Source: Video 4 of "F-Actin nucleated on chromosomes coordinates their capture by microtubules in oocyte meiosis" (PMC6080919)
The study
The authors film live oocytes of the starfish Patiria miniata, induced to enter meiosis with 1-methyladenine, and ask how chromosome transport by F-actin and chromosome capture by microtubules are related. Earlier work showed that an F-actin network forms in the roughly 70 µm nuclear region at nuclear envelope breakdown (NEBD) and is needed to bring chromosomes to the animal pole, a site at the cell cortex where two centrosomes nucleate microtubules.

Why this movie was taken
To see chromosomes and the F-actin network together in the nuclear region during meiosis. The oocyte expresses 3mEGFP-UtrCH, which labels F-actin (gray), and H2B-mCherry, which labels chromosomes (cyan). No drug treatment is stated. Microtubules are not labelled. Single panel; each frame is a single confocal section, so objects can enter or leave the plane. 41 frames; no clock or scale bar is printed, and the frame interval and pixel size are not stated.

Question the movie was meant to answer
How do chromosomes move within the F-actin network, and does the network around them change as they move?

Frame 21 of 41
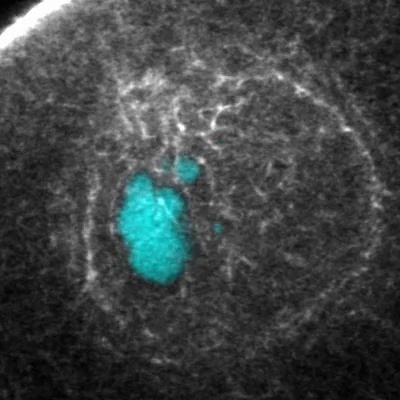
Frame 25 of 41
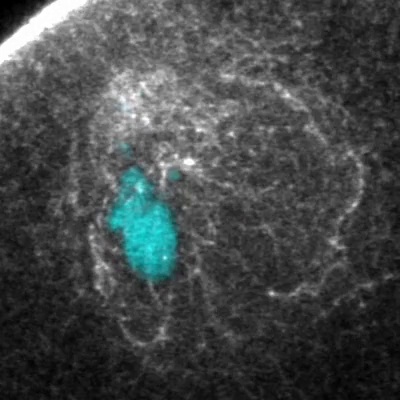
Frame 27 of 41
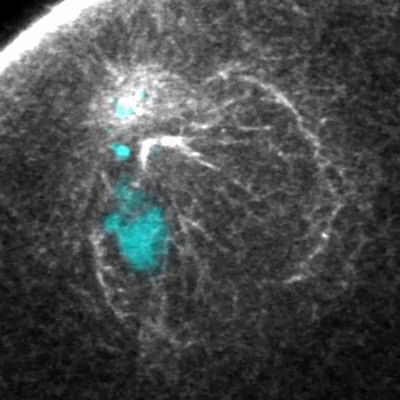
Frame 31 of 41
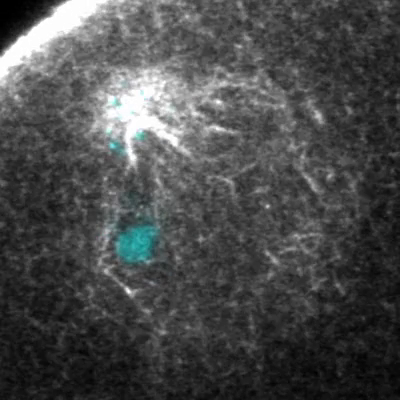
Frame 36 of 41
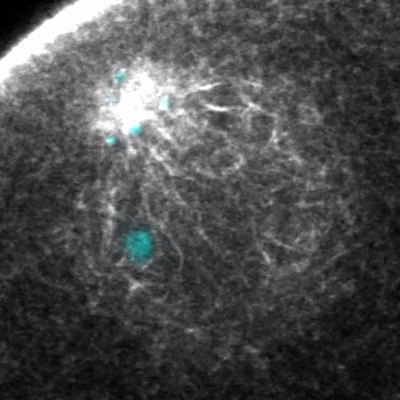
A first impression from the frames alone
Actin accumulates as an arch ahead of the moving chromosome, with long unequal arms trailing behind. Seen: a bright UtrCH bracket forms on the poleward side of the H2B spot, thickens within two frames into an arch several times wider than the chromosome, and travels with it. The chromosome stays in the concavity near one corner, the arm toward the far rim is much longer than the other, and no shell is visible behind. Inference: a symmetric Arp2/3 patch would surround the chromosome, and mesh overtaking it would pile up behind. Actin in front with swept-back arms suggests that the chromosome moves faster than the local mesh and ploughs into it, that nucleation is polarised toward the pole, or that a tensed cable hooks the chromosome and drags it. Each implies a different force balance and a possible one-sided shield against microtubules.

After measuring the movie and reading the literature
Chromosome drags an arch of actin cables along
In one starfish egg cell, a chromosome moving quickly toward the cell edge sweeps strands of the actin mesh into a bright arch in front of it, an event the authors themselves reported and showed in a figure.

The first reader saw a real event, once: one arch, on the one chromosome whose fast run can be followed, in one oocyte. For 19 frames this chromosome hardly moves and the actin around it is even. It then runs toward the animal pole, is lost from view for three frames, and returns in frame 25 with a bright bracket of actin on its leading face. The bracket grows from about 420 to 1080 bright pixels by frame 27, lies close to the chromosome's edge, and advances with it at about 15 px per frame until both slow at the collecting patch.

Some checks weakened the account. Actin in front is 1.6-1.8 times that behind, but random points also lean toward the pole, and a second chromosome with no visible arch scores 1.7-1.9. The arch therefore rests on its shape and travel, not on this ratio. The arm toward the far rim is 1.2-1.9 times the other, not always 'much longer', and one threshold reverses it. Mesh speed could not be measured well, so the claim that the chromosome outruns the mesh is untested here. A scene change at frames 22-27 may add brightness. The run looks about three times faster than the paper's average, though scale and clock are unsure.

The likely cause is that the chromosome, pulled along a microtubule, catches network cables whose held ends trail as arms. Microtubules are unlabelled in this movie, so the cause is inferred from the paper's other experiments: dynein inhibition stops fast transport, and capture proceeds after F-actin is removed. Polarised nucleation is unlikely because Arp2/3 patches are spotty and normally fade by about 8 minutes, but no Arp2/3 test exists for this event. A cable pulling the chromosome and a shell out of plane are not excluded. A shield against microtubules was not tested in this movie; the authors conclude that the network does not stop capture or transport.

The source paper reports the event. Its text says chromosomes are pulled through the network 'dragging F-actin bundles along' and cites this movie. Fig. 3C enlarges this same chromosome and shows the arch. Fig. 3D and Fig. S2C, in other oocytes, show no arch at their scale, nor do the Video 2 frames sampled. What remains is detail from one event: a confirmed observation whose explanation is already in print.

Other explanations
(1) Polarised Arp2/3 nucleation on the chromosome, about 5%. For: could give one-sided actin; no Arp2/3 label or inhibitor in this movie, and capture here is late (about 16-17 min), so the paper's timing may not carry over. Against: patches are spotty, not cable-like, and ArpC1 returns to background about 8 min after NEBD; no patch seen on this chromosome in frames 1-21. (2) A tensed actin cable pulls the chromosome, about 5%. For: bundles touch it and microtubules are unseen. Against: trailing arms look like a load; elsewhere in the paper fast transport is lost with Ciliobrevin D and occurs after Latrunculin B. (3) Closed shell cut on one side, about 4%. For: single section, spot off plane. Against: long straight arms and open rear. (4) Standing bundle entering focus, about 3%. For: scene change at 22-27. Against: arch travels with the chromosome over several frames. (5) Mesh overtaking the chromosome, about 1%: actin is ahead, not behind.

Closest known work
PMC6080919 (source, opened): same movie, same chromosome, same event, named as dragged bundles. Left as new: only arch growth and arm asymmetry, from one event. PMC5788506 (opened, passages): chromosomes sterically trapped in the contracting network; no dragging arch found in those passages. PMC6080928 (commentary listed with the source; not in the open collection). PMC10014578 (not opened, abstract opening only): actin cables cluster chromosomes in human and porcine oocytes; different system.

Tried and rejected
Front/back ratio as proof of the arch: rejected, since a control chromosome with no visible arch scores as high. An earlier by-eye twofold arm asymmetry in frame 27 was replaced by tracing: 1.2-1.9-fold, threshold dependent. Patch-wise phase correlation of the mesh: too weak to show that the chromosome outruns it. Bleaching: rejected, as signal rises locally. Standing bundle entering focus: unlikely, as the arch travels. Search for arches in Video 2: none, weak test. Literature searches: nothing closer than the source.

